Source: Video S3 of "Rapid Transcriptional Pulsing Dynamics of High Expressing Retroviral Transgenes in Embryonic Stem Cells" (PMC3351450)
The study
The authors use the MS2 system to follow transcription of a single-copy retroviral transgene in live mouse embryonic stem (ES) cells. The transgene has a human EF1α promoter driving mRFP fused to an array of MS2 stem-loops.

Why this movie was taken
It is a fast recording of transcription sites in J1 ES cell Clone 3A10 (one provirus, 16 MS2 stem-loops), transiently transfected with MS2-EGFP. Green is MS2-EGFP carrying a nuclear localisation signal: it binds the stem-loop RNA, so accumulated new transcripts appear as a bright focal dot over the diffuse green of unbound protein. In cells that have replicated the locus, sister chromatids could each carry a transcription site. Single panel, green only. Captured in 2D (no z-stack), 63× objective, 2.16 timepoints per second; the red clock (h:min:s) runs from 0.462 s to 5 min 8.224 s. With only one plane, a dot may also move out of focus. Scale not given.

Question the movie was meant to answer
Do the number, position and brightness of focal dots change or stay the same over seconds to minutes, and if they change, how?

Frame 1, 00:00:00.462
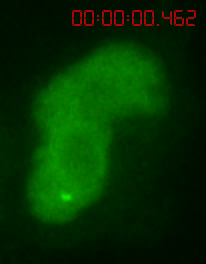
At this single integrated transgene, RNA polymerase II, recruited by the EF1α promoter, makes mRFP transcripts carrying 16 MS2 stem-loops. The nuclear MS2-EGFP pool binds these loops as they emerge (known to bind as coat-protein dimers), so a locus holding several nascent or not-yet-released RNAs gathers enough EGFP to stand out from unbound protein. Dot brightness therefore reports RNA held at the gene: initiation and elongation add to it, while release removes it. The recording asks whether that balance is steady or fluctuates over seconds to minutes, and whether replicated sister copies behave alike.

At the start the locus is active: one compact dot shines well above the diffuse MS2-EGFP, inside the nuclear signal toward one end. The dot is slightly elongated, which could mean two closely paired sister sites, but motion during exposure or the shape of one site would look similar, so I count one for now. The bent outline could be one bent nucleus or two abutting ones: notches mark the bend, but the nuclear pool runs through it without a dim gap. The dimmer rounded regions, one on each side of the bend, are probably nucleoli, which largely exclude the protein. No second dot is visible elsewhere. One provirus in one nucleus would predict exactly that; if there is a second nucleus, its transgene may be silent or out of plane.

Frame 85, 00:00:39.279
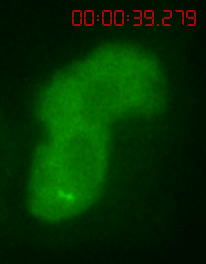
The locus now resolves into two transcription sites, so I correct my earlier count of one. The compact dot shows two lobes by about 7 s, which move further apart as their axis turns from oblique toward lying across the nucleus. A dimmer gap opens briefly near 24 s and clearly near 36 s; at 39 s a faint bridge joins them again. With one provirus per genome, the likeliest explanation is that this cell has replicated the locus and both sister copies carry nascent RNA. Released transcripts typically diffuse away within seconds, so a lasting pair fits RNA tethered to chromatin. Cohesion probably keeps the sisters close while chromatin motion shifts and rotates them. The gap makes a single stretched locus less likely.

The sisters do not hold equal signal: they look fairly similar at 7 s, but the one on the inner, concave side of the nuclear bend is brighter at nearly every moment of this interval, most clearly near 33 s. A lead this lasting could mean different RNA loads, but a steady small difference in depth within a single plane could do the same, so this is not yet evidence of independent initiation or release.

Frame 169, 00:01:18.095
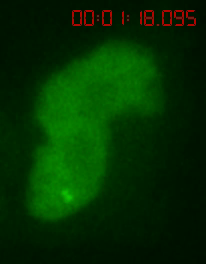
Both sister loci stay active while chromatin motion rearranges them. A dimmer gap separates the two transcription sites just before and after 45 s and through most of 47 to 51 s, which again favours two separate gene copies over one stretched locus. By 52 s they are close again, and from about 61 to 68 s they nearly merge before separating anew. Their axis swings from oblique near 65 s to nearly level at 71 s and steep at 78 s, while the nuclear outline hardly turns. The motion is therefore local, as expected if each locus jiggles on its chromatin fibre while cohesion nearby limits how far the sisters part. Some of the apparent approach may be the pair tilting out of the single plane.

Neither site switches off. The copy on the inner side of the bend stays the brighter one essentially throughout, though by little at some moments, so its lead is steady rather than flickering. Measured against the unbound pool, which has dimmed by about a tenth since the start, the combined signal of the pair stays nearly constant. Over this interval, RNA at each gene is probably retained or replenished about as fast as it leaves; any modest fluctuation remains inseparable from focus changes.

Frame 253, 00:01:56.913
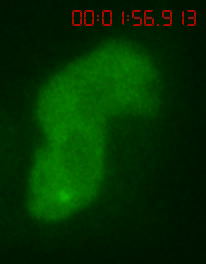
Both sister loci still hold nascent RNA, but they give a weaker and less resolvable signal by the end of this interval. The pair is distinct until about 81 s, then its axis turns from steep toward level, again with little turn of the nucleus, and the two overlap from about 85 to 90 s. Two lobes reappear on and off after that, for instance near 95 and 107 s and again at 110 to 115 s, before they merge into one fuzzy spot at 117 s.

The fading is probably mostly the loci leaving the focal plane. Each lobe broadens steadily as its peak drops, while the signal summed over a wider area stays close to its earlier level relative to the unbound pool. The single spot likewise probably reflects overlap and defocus rather than one sister switching off.

Peak contrast relative to unbound MS2-EGFP nevertheless falls by about a fifth from 78 to 117 s. The pool itself has dimmed by only some 6% in that time, so bleaching is a minor part, and it would dim pool and spot together. Net RNA release could contribute but is not needed to explain the change.

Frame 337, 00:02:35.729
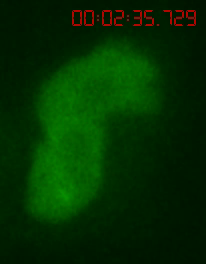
The locus still holds RNA, but its signal ends at its weakest so far. From 118 to about 150 s MS2-EGFP marks a broad, soft spot whose contrast over the unbound pool wavers only modestly, with a shallow low near 130 s. Two side-by-side lobes still show through repeatedly, near 124 to 129 s, at 134 s and again near 143 s, so both sisters probably still carry RNA. After about 150 s the lobes can no longer be told apart, and by 156 s the site has spread into a faint patch.

The last drop is abrupt: peak contrast falls by about a third within some 6 s. The spot widens as it dims, which fits loci moving out of the focal plane better than RNA release, since release should weaken a site without spreading it. The whole nucleus has not visibly changed depth, because the presumed nucleolus keeps the same contrast, so the movement is probably local to this chromatin. At measured polymerase speeds near 3.6 kb per minute (PMC3019111), 6 s corresponds to only a few hundred nucleotides per transcript, so elongation could change the load only slowly.

The unbound pool dims by less than a tenth, so bleaching explains little of this drop. Some net RNA release is still possible, and I cannot tell whether one sister has lost more.

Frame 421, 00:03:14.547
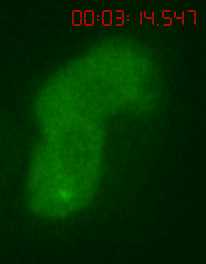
The locus has kept its RNA through the dim period. From 156 to about 173 s MS2-EGFP marks only a faint, broad patch, then contrast climbs over the next 25 s, first partly by 176 s and most clearly from 190 s, until a compact site stands out again at 194 s.

The return is probably chromatin carrying the locus back into focus: the spot narrows as it brightens, the reverse of how it faded, while the presumed nucleolus looks unchanged. Because the recovery takes tens of seconds, polymerases already on the gene could also have added stem-loops, so some gain in RNA is possible, but a burst alone would not explain the sharpening.

The unbound pool has by now lost about 30% of its starting signal, so bleaching is substantial. Measured against that dimmer pool, the returning site is at least as strong as it was at 117 s. This weakens my suggestion of net RNA release through the dim period, though a partial loss remains possible.

A weaker extension of the compact site, on its inner side, could be the sister copy overlapping it or lying at another depth, but I cannot count it as a second site.

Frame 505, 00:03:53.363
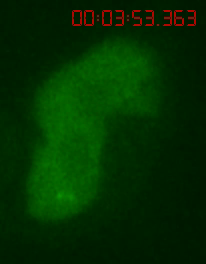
Both sister loci have kept RNA through the period when I could not separate them. The compact site at 194 s broadens by 201 s, shows two lobes at 207 s, and remains a pair at every later point sampled. By 233 s the sisters lie further apart with a dimmer gap between them. This supports my reading that the single spot was overlap or defocus, and makes one stretched locus less likely. Their axis now stays close to level with only small tilts, so local chromatin motion is probably keeping both near the focal plane.

The sisters look similar at 214 s, but from 220 s the copy on the outer side of the nuclear bend is brighter. Having lost their identities during the merging, I cannot say whether it is the earlier leader. Unequal RNA release or initiation is possible; so is slight defocus. Both are faint by 233 s, and bleaching, defocus and modest RNA loss could all contribute, but neither has switched off.

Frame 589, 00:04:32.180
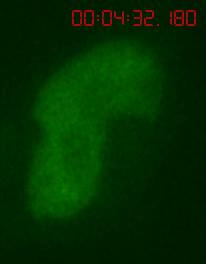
Both sister loci still hold RNA, and they remain two recognisable sites for most of this interval. After the wide separation at 233 s, they draw closer by 240 s, part again at 246 s, form a close, nearly matched pair at 253 s, blur into a band around 255 to 259 s, and are well separated again at 272 s. Their axis now tilts more than in the last interval, so chromatin is again moving the pair locally within a nucleus that hardly turns.

The earlier lead of the outer copy does not last: over this interval the two sisters are close to equal, with small leads passing from one to the other. Such brief differences are near the noise and could come from alternating focus as the pair tilts, so they are no evidence of separate initiation or release, though independent fluctuation remains possible.

The signal looks faint because everything is dimming. The unbound pool loses about a further tenth, and relative to it each sister keeps most of its contrast, still peaking nearly half as much again as the pool at 272 s. Bleaching and shifting focus can therefore account for most of the fade, and only a small decline in RNA remains to be excluded.

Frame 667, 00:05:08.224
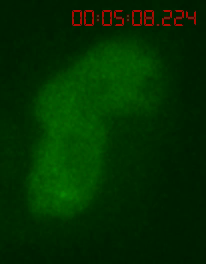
Both sister loci probably still hold RNA at the end. Single moments look like bars, streaks or smears because the signal is now close to the noise, but over a few seconds at a time MS2-EGFP keeps marking two sites, an outer one that is usually brighter and a weaker one on its inner side. Their contrast over the unbound pool stays nearly level from 272 to 308 s, so this interval shows neither a shutdown nor a new burst. Their spacing is among the widest of the recording, with chromatin still tilting the pair slightly.

Across five minutes, neither sister demonstrably switches off. At measured speeds near 3.6 kb per minute (PMC3019111), a transgene of a few kilobases is transcribed in a minute or two, so this persistence suggests continued initiation. Paused polymerases or slowly released RNA could also prolong it: the model in that study had about 42% of polymerases pausing, for 6 min on average, and RNA held for 50 s after elongation.

The unbound pool has lost nearly half of its starting signal, so bleaching explains much of the fall in dot brightness. Peak contrast relative to the pool is still about a third lower than in the first 80 s. The wider spacing of the sisters and softer focus probably account for much of that, leaving room for only a modest decline in RNA load.

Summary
RNA polymerase II transcribes one integrated transgene, and MS2-EGFP binds the stem-loops of each new transcript, so RNA held at the gene shines above the unbound nuclear pool. The locus is already active at 0.5 s, as a slightly elongated dot. From about 7 s it resolves into two sites, most likely replicated sister copies, which show a clear gap by 36 s and are still distinct at 78 s. Local chromatin motion swings their axis and changes their spacing while the nucleus hardly turns. From about 85 s the signal softens and the sites overlap on and off, spreading into a faint patch from about 156 to 173 s, then narrowing again into a compact spot by 194 s. Two sites reappear soon after 200 s, are well separated at 233 s, and remain visible as a weak pair to the end. The unbound pool loses nearly half its signal over five minutes, so bleaching explains much of the fade. Persistent signal suggests continued initiation, unless paused polymerases or finished RNA leave slowly.

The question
This movie answers it partly. The visible number alternates between one and two: one elongated dot at 0.5 s, two at 78 s, an unresolved patch at 156 s, two at 233 s, and a clear outer site with a weaker inner one at 308 s. Because the pair returns after merging, and the spot widens as it dims and narrows as it recovers, overlap and defocus explain these changes better than sisters switching off. Position is stable on the nuclear scale, but the sisters shift, rotate and change spacing within seconds. Brightness relative to the unbound pool is nearly steady for the first 80 s, dips with defocus around 165 s, largely recovers by 200 s, and ends about a third lower at its peak; much of that last loss fits wider spacing and softer focus. RNA evidently stays at the gene for minutes, but a single bleaching plane cannot separate focus changes from modest changes in RNA load or show whether the sisters fluctuate independently. Real changes over longer times are likely: in a z-projected recording of the same clone (Video S4), the site brightens severalfold within ten minutes and almost disappears by about 17 min, although its pool still shows.

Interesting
First, sister spacing changes repeatedly, with clear gaps near 36, 50 and 233 s and near-merging at 61 to 68 s. Cohesion near the locus may be loose enough to let the copies move partly independently. In human cells, tagged sister loci cycle between unresolved and partly resolved states every few minutes in late G2 (PMC6504890); here the projected spacing changes faster. I am fairly sure of the changing projected spacing, less of the cause. Fast 3D tracking with a DNA label at the locus, with and without acute cohesin depletion in G2 cells, would test this.

Second, the centre of the pair stays within a region about a tenth as wide as the nucleus despite its constant motion. This suggests confinement by surrounding chromatin, with moderate confidence. Tracking it relative to other chromatin landmarks, before and after blocking transcription, would test whether activity affects confinement.

Third, the two sisters carry similar RNA signals but with leads that last: the inner copy is brighter for almost the whole first 80 s, the outer one from about 214 to 233 s and usually again at the end. Such leads could be independent initiation at two identical genes, or a lasting tilt of the pair through the focal plane. This is tentative, because identities were lost during the merging. Fast z-stacks with a DNA label on each sister would tell.

